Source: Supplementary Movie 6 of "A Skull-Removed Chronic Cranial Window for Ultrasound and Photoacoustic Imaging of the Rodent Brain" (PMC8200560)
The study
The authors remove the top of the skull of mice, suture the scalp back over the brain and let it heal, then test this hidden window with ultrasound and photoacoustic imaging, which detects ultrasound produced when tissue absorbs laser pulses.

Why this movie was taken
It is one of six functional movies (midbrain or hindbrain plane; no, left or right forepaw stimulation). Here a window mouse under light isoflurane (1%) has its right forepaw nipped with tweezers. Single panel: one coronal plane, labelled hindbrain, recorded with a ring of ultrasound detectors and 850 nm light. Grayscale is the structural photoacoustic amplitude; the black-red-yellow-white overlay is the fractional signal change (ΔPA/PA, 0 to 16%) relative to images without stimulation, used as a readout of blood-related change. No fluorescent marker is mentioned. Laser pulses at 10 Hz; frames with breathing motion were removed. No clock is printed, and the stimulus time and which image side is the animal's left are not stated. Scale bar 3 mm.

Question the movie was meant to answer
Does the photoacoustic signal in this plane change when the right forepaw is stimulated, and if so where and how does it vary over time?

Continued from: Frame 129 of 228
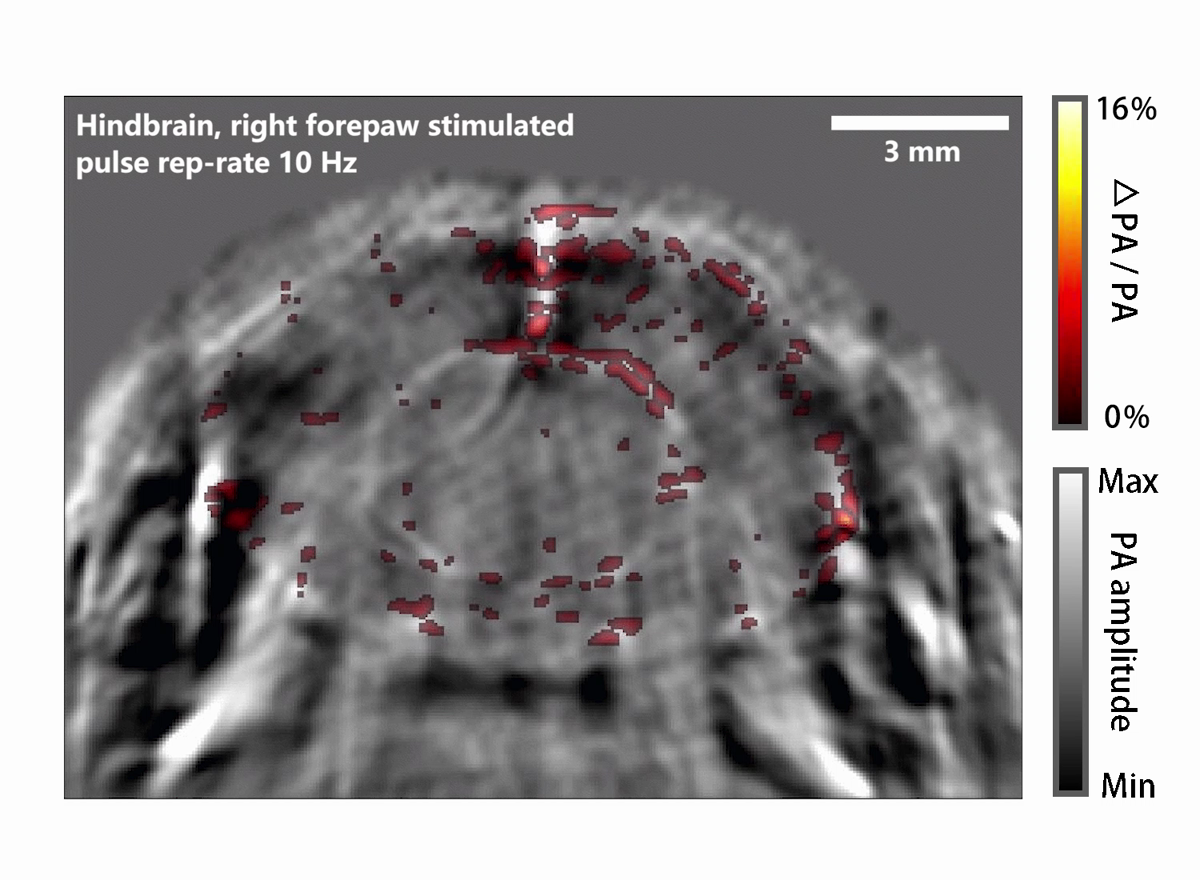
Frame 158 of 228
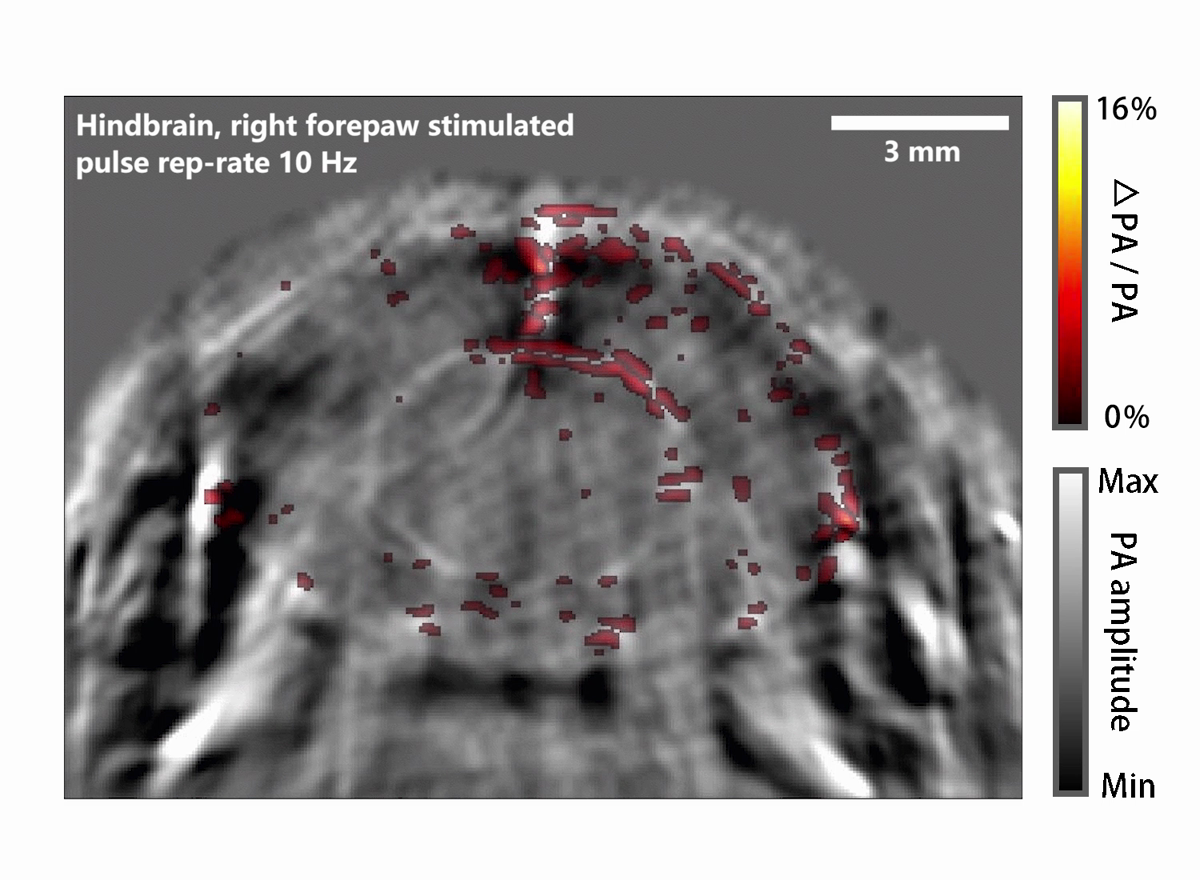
The head's vessels lose most of the sixth rise in one image at frame 131, regain part of it by 133, then swing at an intermediate level before a broad rise by 148 that they largely keep. At the 131 drop the area of raised signal falls by about three-quarters, though the midline, outline and favoured lateral vessel never go silent. The partial recovery holds through frame 139, weakens again at 143, and at 148 the midline, outline, favoured lateral vessel, base and scalp margin rise together, with that lateral vessel near 12%.

In both low points the midline lumen weakens with everything else, and the opposite lateral vessel's signal shrinks without moving clearly back onto the vessel. One shared change in amplitude, perhaps from blood pressure or venous filling, therefore explains these cycles better than switching between two states.

By frame 155 the raised area halves and then partly recovers by 158, with fewer spots at the base and in tissue than at 148. The outline remains well covered near the midline, which a uniform fade would not favour. A slower rise in blood volume or oxygenation after the nip, carrying fast swings on top, is now more plausible than my earlier notes allowed. No nucleus or cerebellar region stands out.

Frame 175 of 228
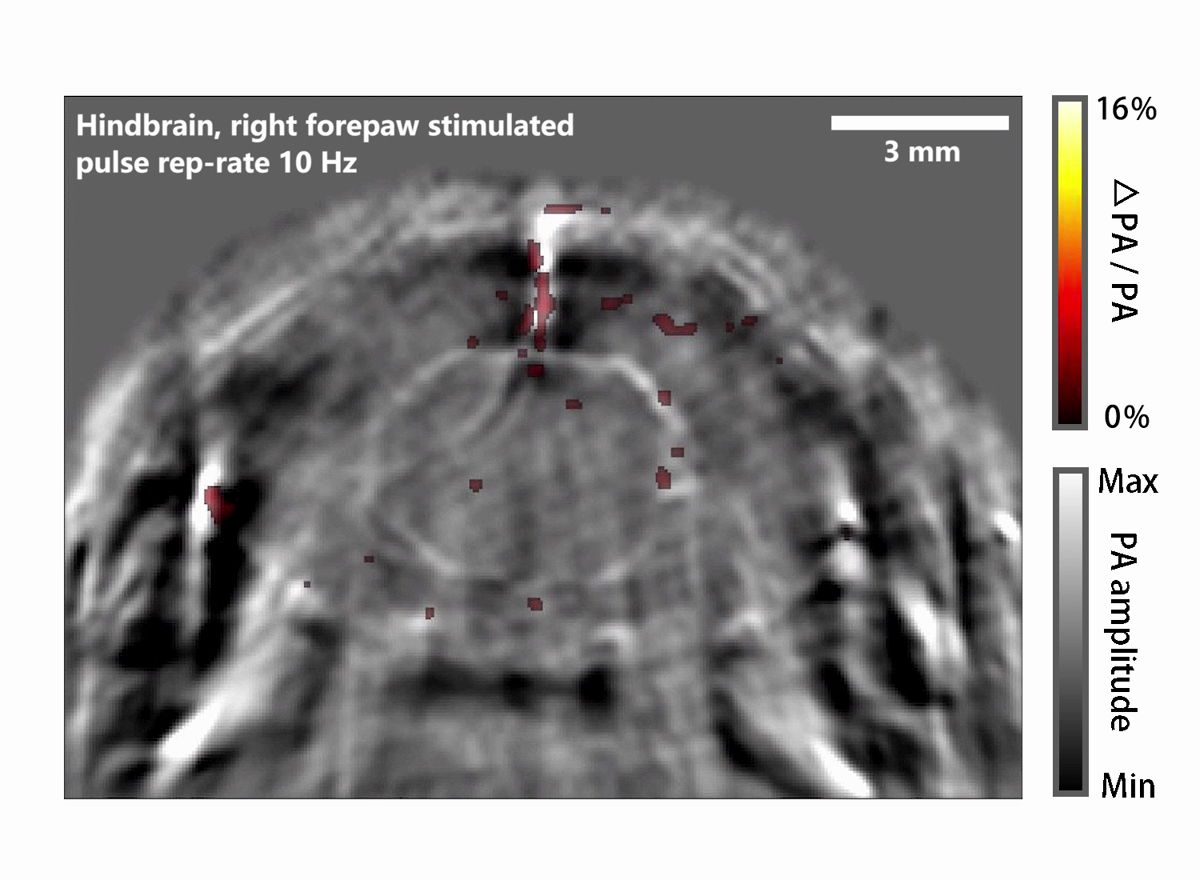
The head's vessels hold the raised state through two swings, then lose it almost completely, so the nip leaves no steady, localised blood response in the brain. The rise peaks again at frame 161, with the favoured lateral vessel near 12%, falls by about half through frame 167, recovers partly by 169 and begins to thin at 172. By frame 175 that vessel is silent, and the curved outline and base keep only isolated spots.

The midline vein, however, now carries signal in a stretch of lumen bare at frame 172, and the opposite lateral vessel's signal lies back on the vessel instead of its inner side. This repeats the pattern at frames 95, 106 and 117. Different venous filling or a slight tilt could produce it.

The collapse rules out a steadily held rise but not a passing one. From frame 59 to 172, about 40 images or at least 4 seconds, the average ΔPA/PA signal was about two and a half times that before frame 54. That envelope is slow enough for a haemodynamic response, local or driven by blood pressure, beneath the faster swings. The dorsal tissue patch seen at frame 127 also returns at 175 while the vessels are quiet, but no organised cerebellar or brainstem response appears.

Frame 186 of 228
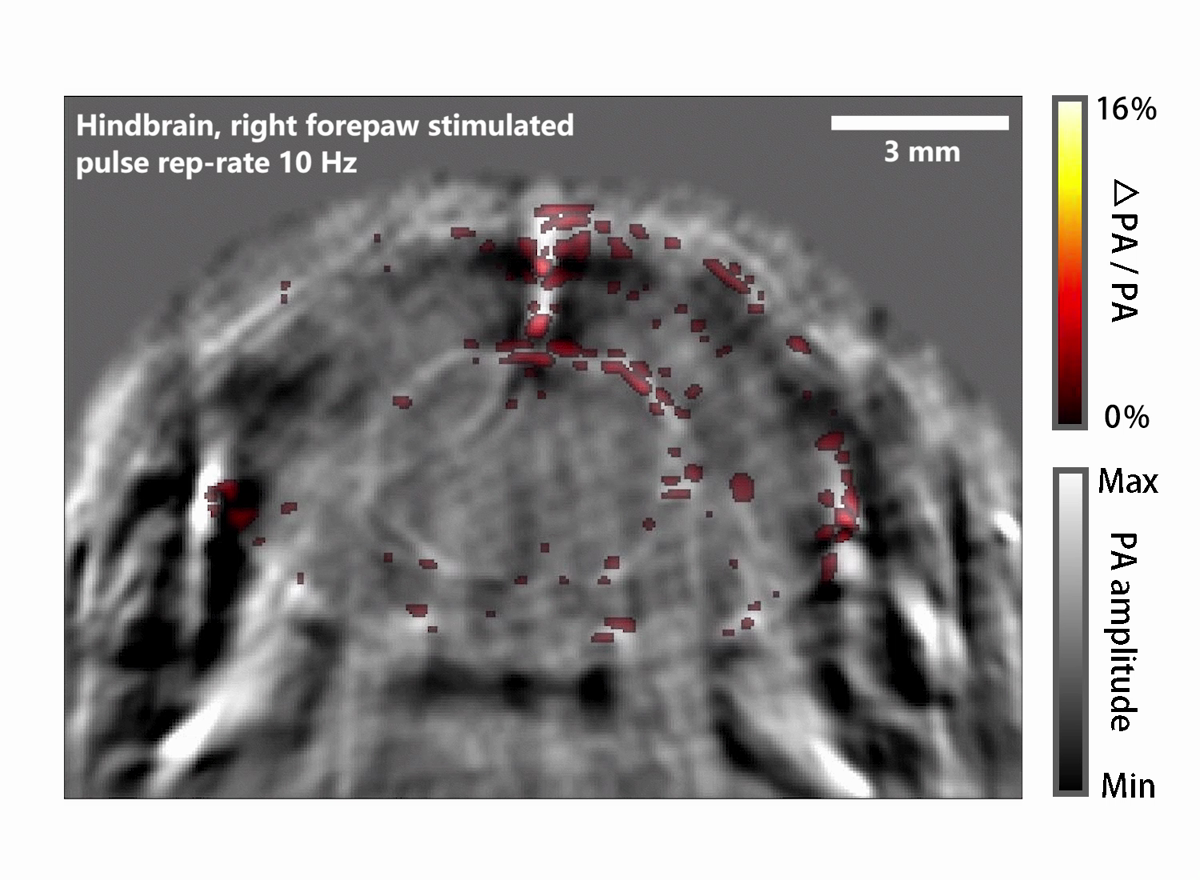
The head's vessels swing through two more broad ΔPA/PA rises separated by a near-silent lull, so the higher, shallower fluctuation of frames 148-172 was temporary and the nip still leaves no sustained brain response. The midline, scalp margin, curved outline, favoured lateral vessel and base rise together at frame 177, fall almost silent by 181, then return more strongly by 184 and hold at 186. Both rises are smaller than those before: the favoured lateral vessel reaches only about 7% at 186, against about 12% at 161.

Each state repeats in detail. In both lulls the midline vein carries signal along a stretch of lumen that is largely bare in both rises, and the opposite lateral vessel's signal lies on the vessel rather than its inner side. The head may return to two slightly different tilts, or a repeating pressure wave may fill the veins differently; opposite vessel flanks rise together, so a simple sideways shift is unlikely to explain the rises.

One tissue patch, between the outline and the favoured flank, is small at 177 and 184 and larger at 186. The same spot was raised at 62, 70 and 111 and in some lulls, such as 78 and 120. It may be a small vessel; it gives little evidence of a local response unless it outlasts this rise.

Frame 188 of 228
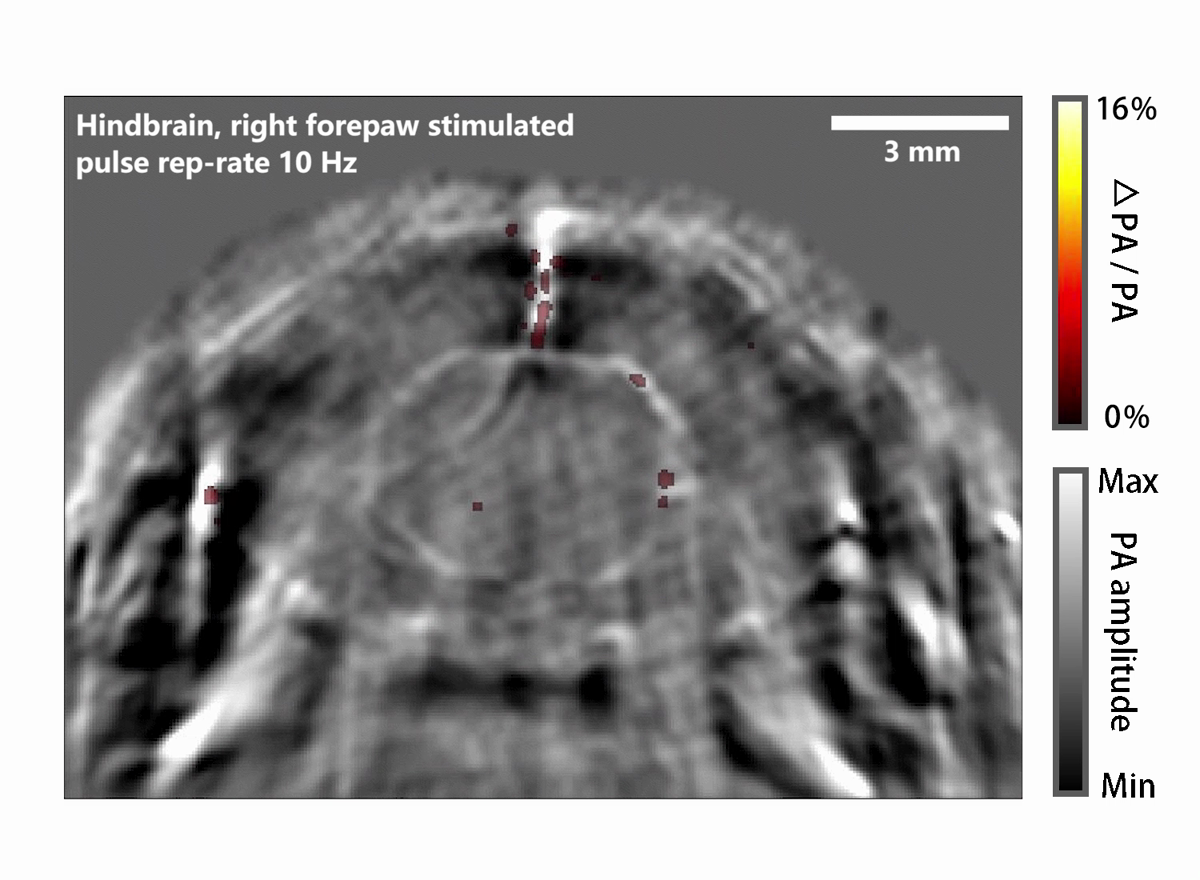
The head's vessels lose this rise in one image step, and the brain-tissue patch I flagged at frame 186 disappears with them. That patch therefore does not outlast the rise and gives no support here for a lasting local neurovascular response to the nip, although the site has been raised repeatedly before. The scalp margin, base and favoured lateral vessel fall silent together, which again points to a shared driver.

The weak remnants are rearranged rather than simply fainter. Midline signal returns to the lumen and mostly one edge, spots beside the outline's lateral bright point lie on its inner side, and the opposite lateral vessel's signal returns from its inner side onto the vessel. These few spots suggest a slight change in head position or in how the veins are filled. They do not establish one common direction: the flanks that keep signal differ between the two halves, and the opposite vessel is only partly covered by the overlay. Pulse, breathing or pressure could set off either change.

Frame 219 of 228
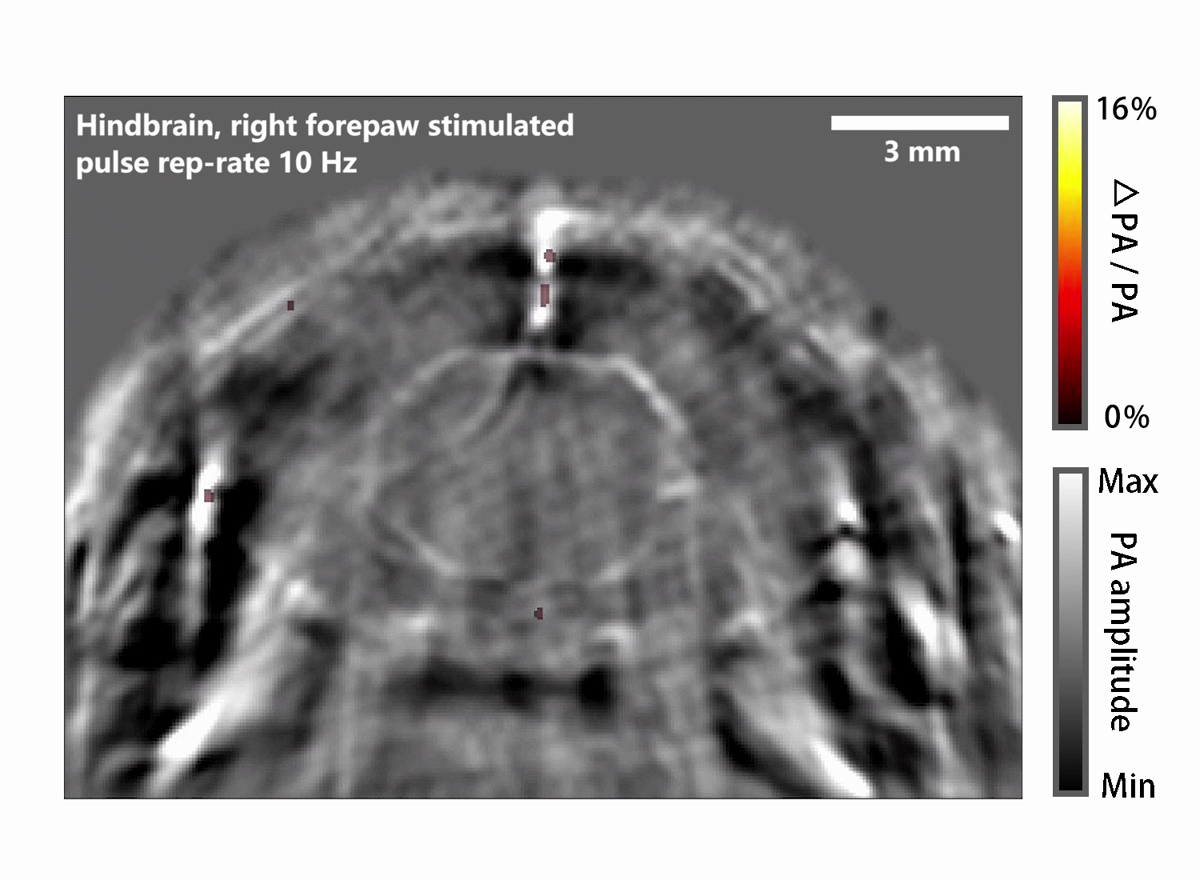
The head's vessels pass through a broad rise and several weaker ones, then return almost to reference level, so the brain shows no lasting increase in blood signal after the nip. ΔPA/PA is slightly raised at 193 and falls by 198. The strongest and broadest rise comes at 199-201, spanning the midline, curved outline, scalp margin, favoured lateral vessel and base; it declines by 203 and is nearly gone by 206. A smaller rise at 214, about half that area, lies mainly on the midline, outline, base and favoured lateral vessel, and by 219 only a few tiny spots remain. The sparse tissue spots never gather into a cerebellar or brainstem response.

Even the largest rise here, near 7%, is well below the 11-12% peaks reached before frame 175, so the swings have weakened as well as paused. A subsiding response to the nip, a settling blood pressure or less movement could all do this.

The opposite lateral vessel carries signal on its inner side at 193, 201 and 203 but none at 214, and the final lull leaves the midline lumen mostly bare. Gains now favour one set of vessel flanks more than in the large earlier rises, so slight displacement probably contributes more here. Near-silence argues against lasting hyperaemia, although this increase-only overlay could hide decreases.

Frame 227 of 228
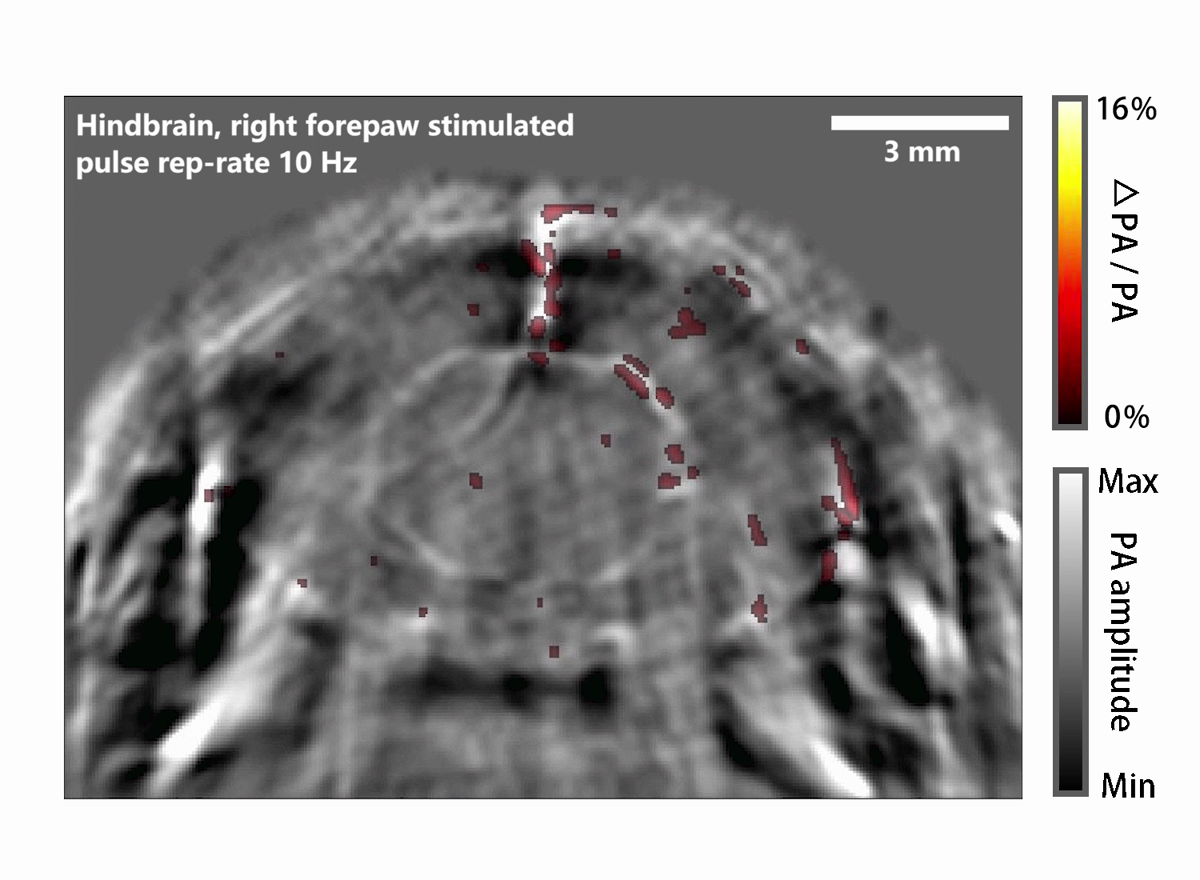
The head's vessels build weakly from near silence and then share another abrupt rise in ΔPA/PA, so the quiet at frame 219 was another trough in the fluctuation rather than a final recovery. Low signal first gathers within the midline vein, with small spots on the favoured lateral vessel and then the curved outline. A slight venous filling change could do this, but strong absorbers may simply cross the threshold first.

At frame 227 the midline, scalp margin, outline and favoured lateral vessel rise together, to only about 5-6%. Part of the upper midline lumen loses signal as its edges gain it, which could be slight displacement; signal on both edges of the outline fits widening or blur better. The patch between outline and scalp is at the site that also rose at 92, 111 and 127, so it recurs, but the movie ends too soon to test whether it lasts.

Overall, the plane's blood signal changes repeatedly, and far more than the 2% or less in the unstimulated recording of this plane, but no brain region shows a distinct, sustained response. Without stimulus timing, a small local response could be hidden.

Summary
In a mouse brain, active neurons and astrocytes make arterioles dilate, so a forepaw nip can raise local blood volume and oxygenation. Both raise ΔPA/PA, which reports blood, not neuronal firing. Breathing, heartbeat, blood pressure and head movement can raise it too.

At frame 1 the plane is nearly quiet. By frame 7 a rise follows the midline vein, the outer curved outline and one lateral vessel, favouring one half of the head. Broad rises then recur, for example near frames 62, 70, 89-92, 100, 111, 129, 148 and 161, separated by lulls. They are largest from about 59 to 172, reaching about 12% on the favoured lateral vessel. After the collapse at 175 they are smaller, with peaks at 184-186, 199-201, 214 and 227 and near silence at 219. The deep core never gains more than scattered spots. Each image is held for two or three frames, so the movie contains about 82 images, at least 8 seconds at 10 Hz; removed breathing frames prevent exact timing.

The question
The movie answers this partly. The signal does change: rises recur at the midline vein, outer curved outline, base and lateral vessels, mostly in one half (frames 70, 100 and 158, compared with 1), and fall away between (98, 181, 219). Fast swings ride on a slower envelope that is highest from about 59 to 172.

The changes go with stimulation. In the unstimulated recording of this plane they stay below about 2% and show no comparable one-sided rise. How the nip causes them is not answered. The stimulus time is unknown, distant vessels change together within single images, and no cerebellar or brainstem region stands out, so pressure, pulse or movement may explain much of it. A small local response could be hidden, and decreases are not displayed.

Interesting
First, the favoured half persists across most rises (70, 100, 158, 227), with about three times the signal of the other half. In the companion midbrain recordings it is the same half for the right paw but the opposite half for the left paw, so fixed uneven light or detection is an unlikely cause. A pressure surge alone should not pick a side; lateralised blood flow could, but so could the paw's pull tilting the head. Repeated nips with the head's position tracked and image orientation marked would separate these.

Second, the midline lumen and opposite lateral vessel often carry different signal patterns in lulls and rises (100, 106, 186, 188), which suggests displacement. Yet in the broad rises opposite vessel flanks gain about equally, as a change in signal strength would give and a simple sideways shift would not. Movement may contribute more near 193-214, where the flanks are less balanced. The structural image is a fixed picture, so registering the unprocessed images and displaying decreases is needed to measure head motion.

Third, the stronger rises from 59 to 172 last at least 4 seconds, slow enough for a haemodynamic response. Small tissue spots in the favoured half also recur at the same sites (92, 111, 127, 175), and were almost absent without stimulation. This might be local neurovascular coupling or a pressure- or arousal-linked increase; confidence is low from one recording. Marked, repeated nips with blood pressure recording, plus several wavelengths to separate blood volume from oxygenation, would test it.

